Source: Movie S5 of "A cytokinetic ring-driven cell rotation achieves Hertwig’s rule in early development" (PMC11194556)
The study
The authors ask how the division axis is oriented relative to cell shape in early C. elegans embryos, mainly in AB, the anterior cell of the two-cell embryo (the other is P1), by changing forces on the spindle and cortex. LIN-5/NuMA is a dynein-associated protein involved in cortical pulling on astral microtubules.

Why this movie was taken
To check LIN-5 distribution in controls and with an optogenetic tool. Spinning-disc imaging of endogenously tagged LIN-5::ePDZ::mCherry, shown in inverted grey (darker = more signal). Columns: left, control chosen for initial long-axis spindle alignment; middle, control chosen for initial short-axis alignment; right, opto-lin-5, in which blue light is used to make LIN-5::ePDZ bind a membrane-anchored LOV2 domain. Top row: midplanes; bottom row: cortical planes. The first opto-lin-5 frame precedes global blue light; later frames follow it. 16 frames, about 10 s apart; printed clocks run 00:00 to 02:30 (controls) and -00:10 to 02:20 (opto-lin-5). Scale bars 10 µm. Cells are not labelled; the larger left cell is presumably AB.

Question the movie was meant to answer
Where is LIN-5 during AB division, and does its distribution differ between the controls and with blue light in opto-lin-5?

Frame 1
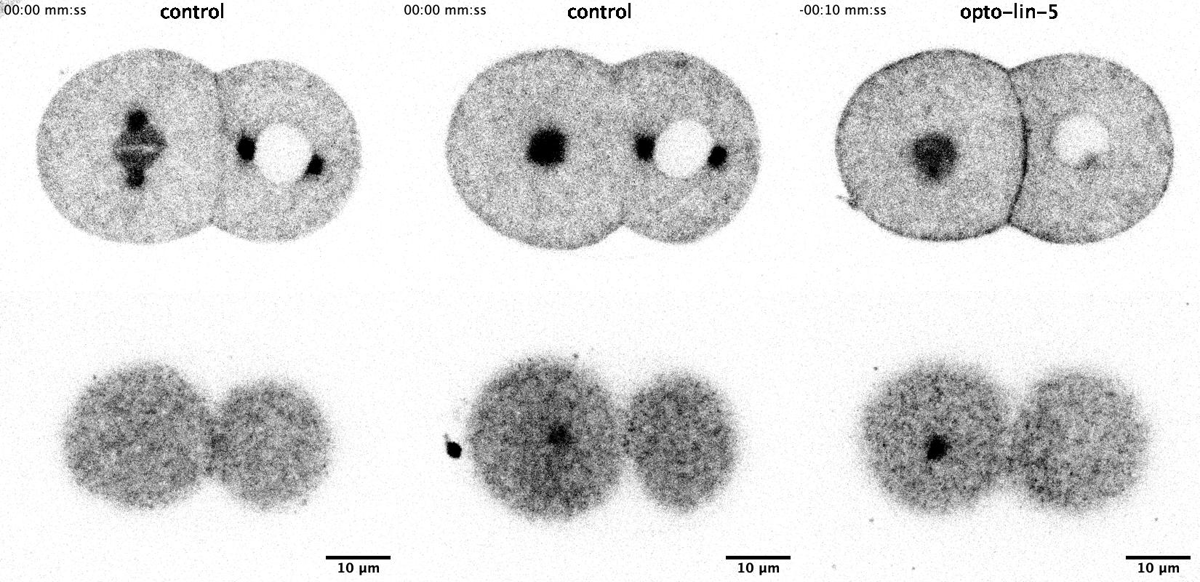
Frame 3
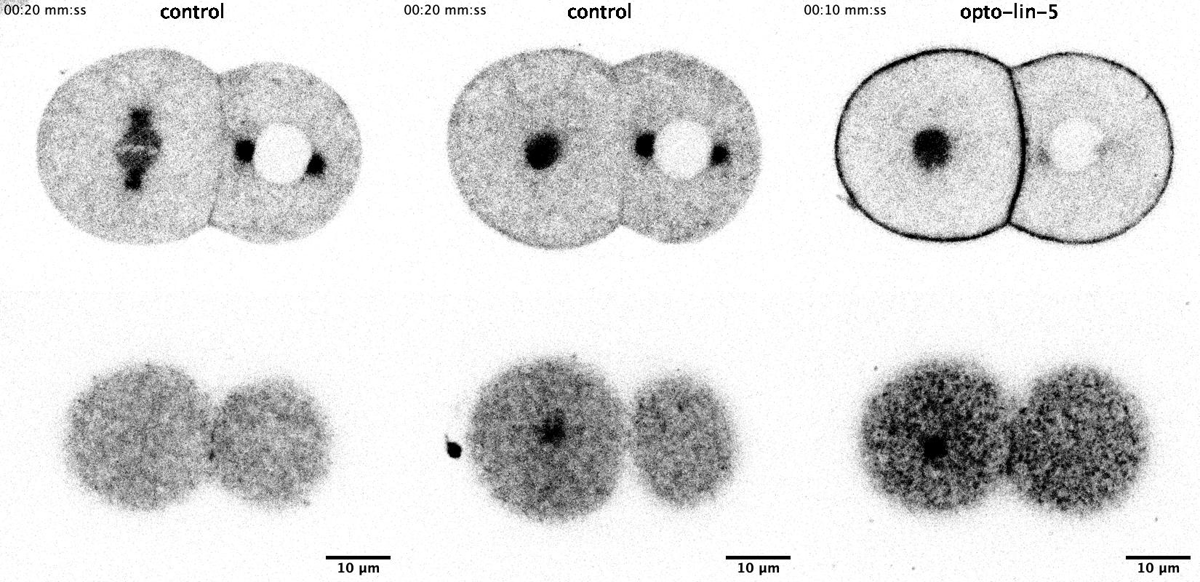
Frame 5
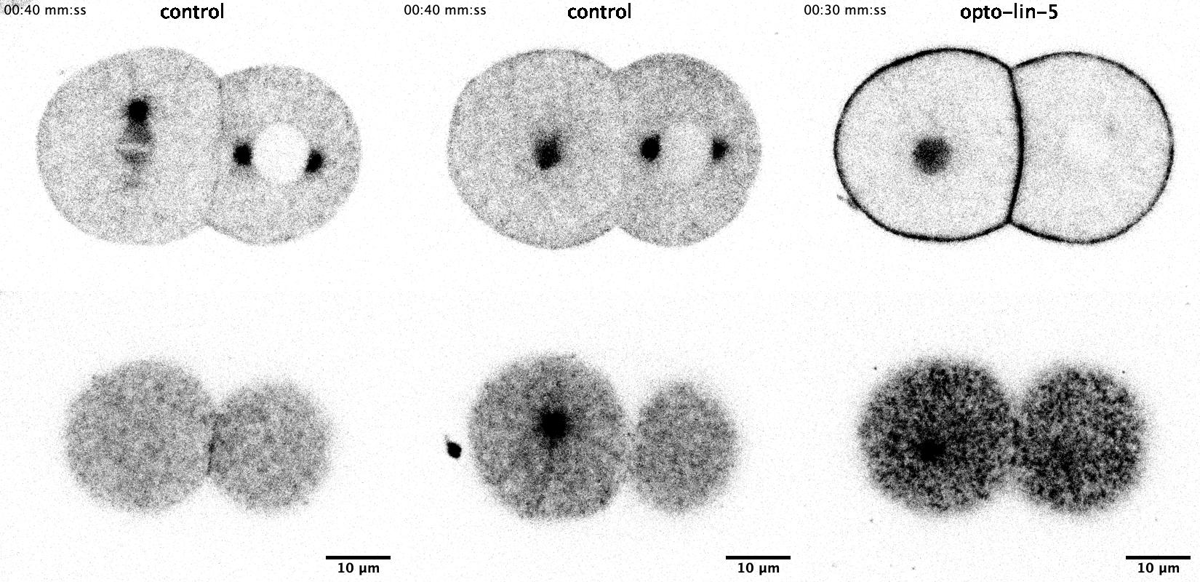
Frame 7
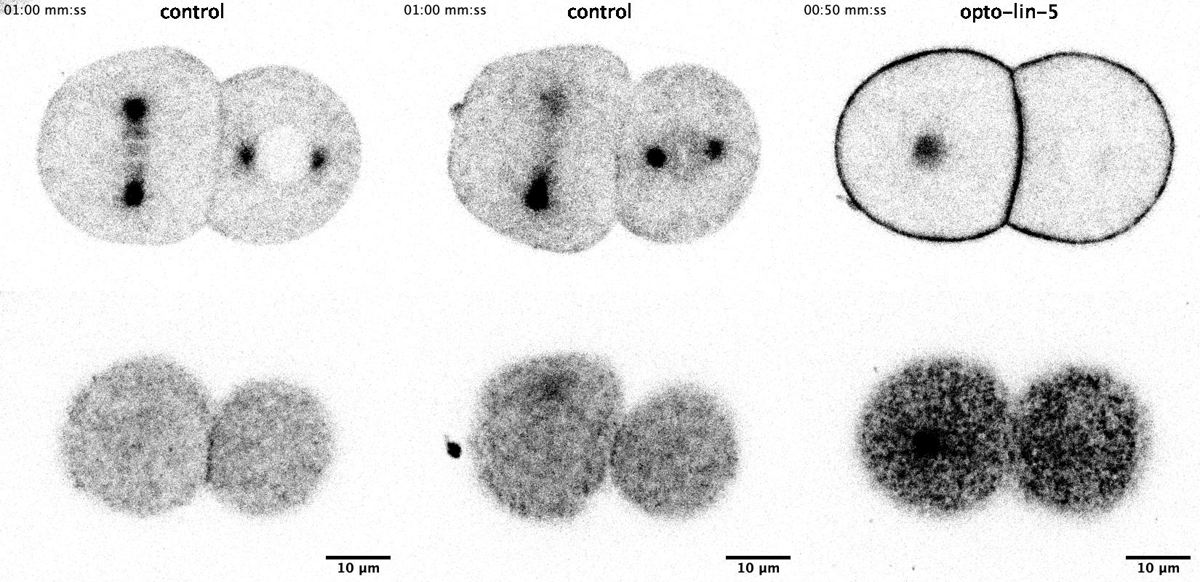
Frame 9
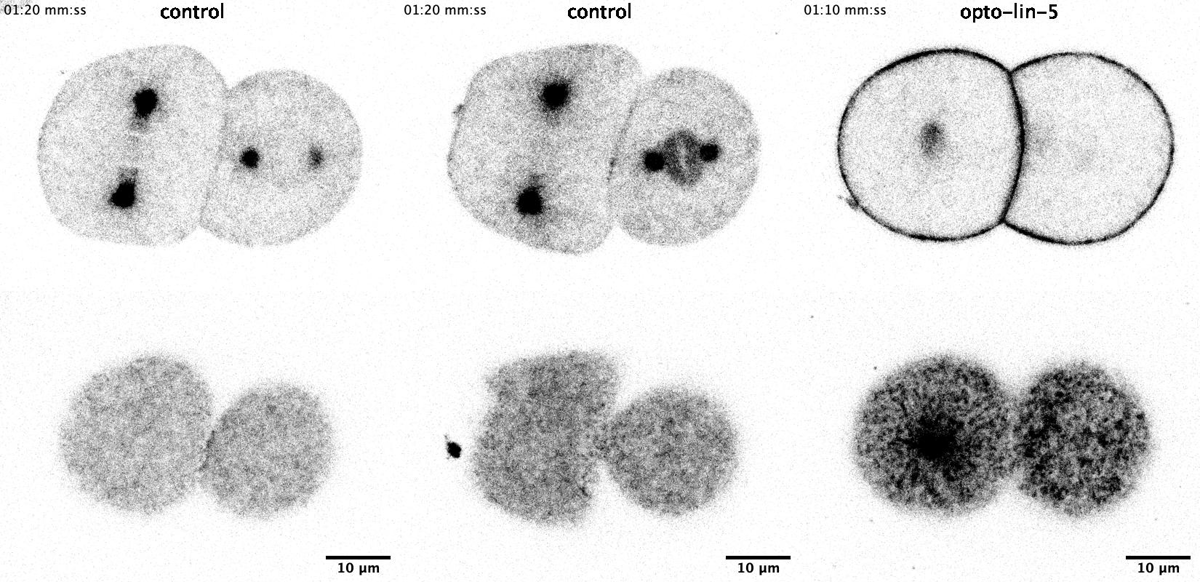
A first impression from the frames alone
AB's near pole alternates between two positions in successive frames, then stops before the turn. Seen: from opto clock 00:10 to 01:00 the pole shifts about 2-3 µm one way in one frame and back in the next, for about six frames. The alternation is lost by 01:10, and the pole then slides steadily to one side. Established: P0 spindles oscillate under cortical dynein pulling. Inference: broad LIN-5 recruitment may drive a regular oscillation in AB that gives way to directed rotation. The apparent 20 s period equals the sampling limit, so the true oscillation may be faster and aliased.

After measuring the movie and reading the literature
LIN-5-boosted AB spindle pole swings between frames
In one embryo with extra LIN-5 at the cell membrane, one end of the AB spindle jumps back and forth by up to 4 µm every 10 seconds before sliding away, but the paper already measured this extra wobble and none of its three comparable recordings shows the same alternation.

The tests that would prove an oscillation, fast imaging and a dynein depletion, cannot be run here, and the repeat test came out against it: 0 of 3 other opto-lin-5 recordings alternate from frame to frame.

What is seen is real. In this embryo the AB spindle stands almost end-on, with one pole near the imaged cortex. The pole reverses at every step from frame 1 to 9 (7 of 7 reversals), swinging 3.7, 4.0, 2.9, 2.1, 1.7 and 1.6 µm after light, then moves the same way twice. Tracking error is 0.14-0.4 µm. The spindle's cross-section in the midplane, a separate image, alternates along x in step with it (r = -0.81; joint p = 0.0002, post hoc). Two other coordinates do not alternate reliably. Outlines, footprint and registration do not follow the pole, so stage or focus stepping is unlikely, although one P1 pole brightens only in some even frames. Neither control in this movie alternates.

The likely cause, extra cortical pulling, is inferred and is the paper's own conclusion. Fig. S2 plots transverse pole variance rising from lin-5(RNAi) through control to opto-lin-5, and the text says so. This embryo's 1.95 µm² fits the published opto-lin-5 spread but is not far outside the controls. Measured perpendicular to the spindle, 5 of 6 opto poles in S6 and S9 exceed both S4 control poles; one opto-lin-5; nmy-2(ts) pole does not, and one nmy-2(ts) pole without the tool reaches 2.29 µm² by drift. Fielmich et al. 2018 saw excessive three-dimensional movement with the same tool in the one-cell embryo.

The rhythm is weak. A 20 s period sampled every 8 s should give a lag-1 correlation near -0.8; the S6 poles give +0.40 and +0.35. The S9 opto poles give -0.17 to -0.31, and none of 36 overlapping nine-frame windows reverses every time. Different embryos, temperatures and intervals leave aliasing open.

Nor does the swing visibly become the turn. Movement calms in S6 before rotation, but also in the opto-lin-5; nmy-2(ts) panel, which never rotates. The source attributes the turn to a LIN-5-independent, actomyosin mechanism. Whether blue light started the swing cannot be told from one pre-light frame.

Verdict: a true observation in one embryo, mostly already published. Only its apparent regularity is unreported, and that is unproven.

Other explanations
(1) A regular oscillation of about 20 s, or a faster aliased one. For: 7/7 reversals in two coordinates, r = -0.81, falling amplitude. Against: nine samples at the Nyquist limit; uncorrelated positions give 7/7 in one coordinate about 4% of the time; 0 of 3 other opto recordings. About 25%. Aliasing is untested.
(2) Stage, focus or display stepping. Against: registration, footprint and edges. A point for it: P1's right pole is bright in the midplane in frames 2, 4 and 8 only, all even, and faint in the rest of frames 1-10. The P1 outline does not alternate to match, so P1's own motion is the simpler reading. Under 5%.
(3) Tracker noise on a darkening cortex. Against: 0.14-0.4 µm error versus 1.6-4 µm steps; visible by eye. Under 3%.
(4) The spot is a cortical LIN-5 patch, not the pole; the source legend leaves this open. Coupling to the midplane spindle and rays around the spot from about frame 8 favour a pole. About 10%.

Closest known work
PMC11194556 (source, opened; nearest): same cell, tool and effect, n=15; reports larger transverse fluctuation, not periodicity or the stop.
PMC6214656 (Fielmich et al. 2018, opened; nearest outside paper): same LIN-5::ePDZ/PH::LOV tool. LIN-5 recruitment gave 'excessive movements in all three dimensions' within seconds of light, and 'excessive rocking of centrosomes' before spindle assembly. Differs: one-cell embryo, 0.5 s exposures in the rocking movie.
PMC11297845 (Hargreaves 2024, opened by keyword): force-generator model with noise-driven oscillation; fewer generators end oscillation. Theory, not AB.
PMC13448692 (opened by keyword): spindle scaling from the 2-cell stage; no passage on AB oscillation returned.
PMC13277819 / PMC13712525: search openings only, not opened; one-cell C. inopinata.
Left as new: only the frame-by-frame alternation in one embryo, whose rhythm is unproven.

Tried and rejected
A wide-window tracker jumped to cortical noise, replaced in a check. First S6 two-pole tracking swapped poles or hit membrane, replaced in a check. Variances in a check used image y (x for S3), which is not transverse for the oblique S4 spindle; replaced by projection perpendicular to each spindle. S9 opto-lin-5 variances of 14 µm² in a check included rotation and lost poles; a check uses frames 1-11 only. An earlier wording that fluctuations were larger in all three opto recordings was narrowed to 5 of 6 poles. Even/odd focus stepping was tested by footprint and edges and rejected. A midplane area test at low threshold did fluctuate (residuals up to 27 of about 1,400 µm²); judged threshold noise because membrane edges are steady. Speck tracking found no usable fiducial.

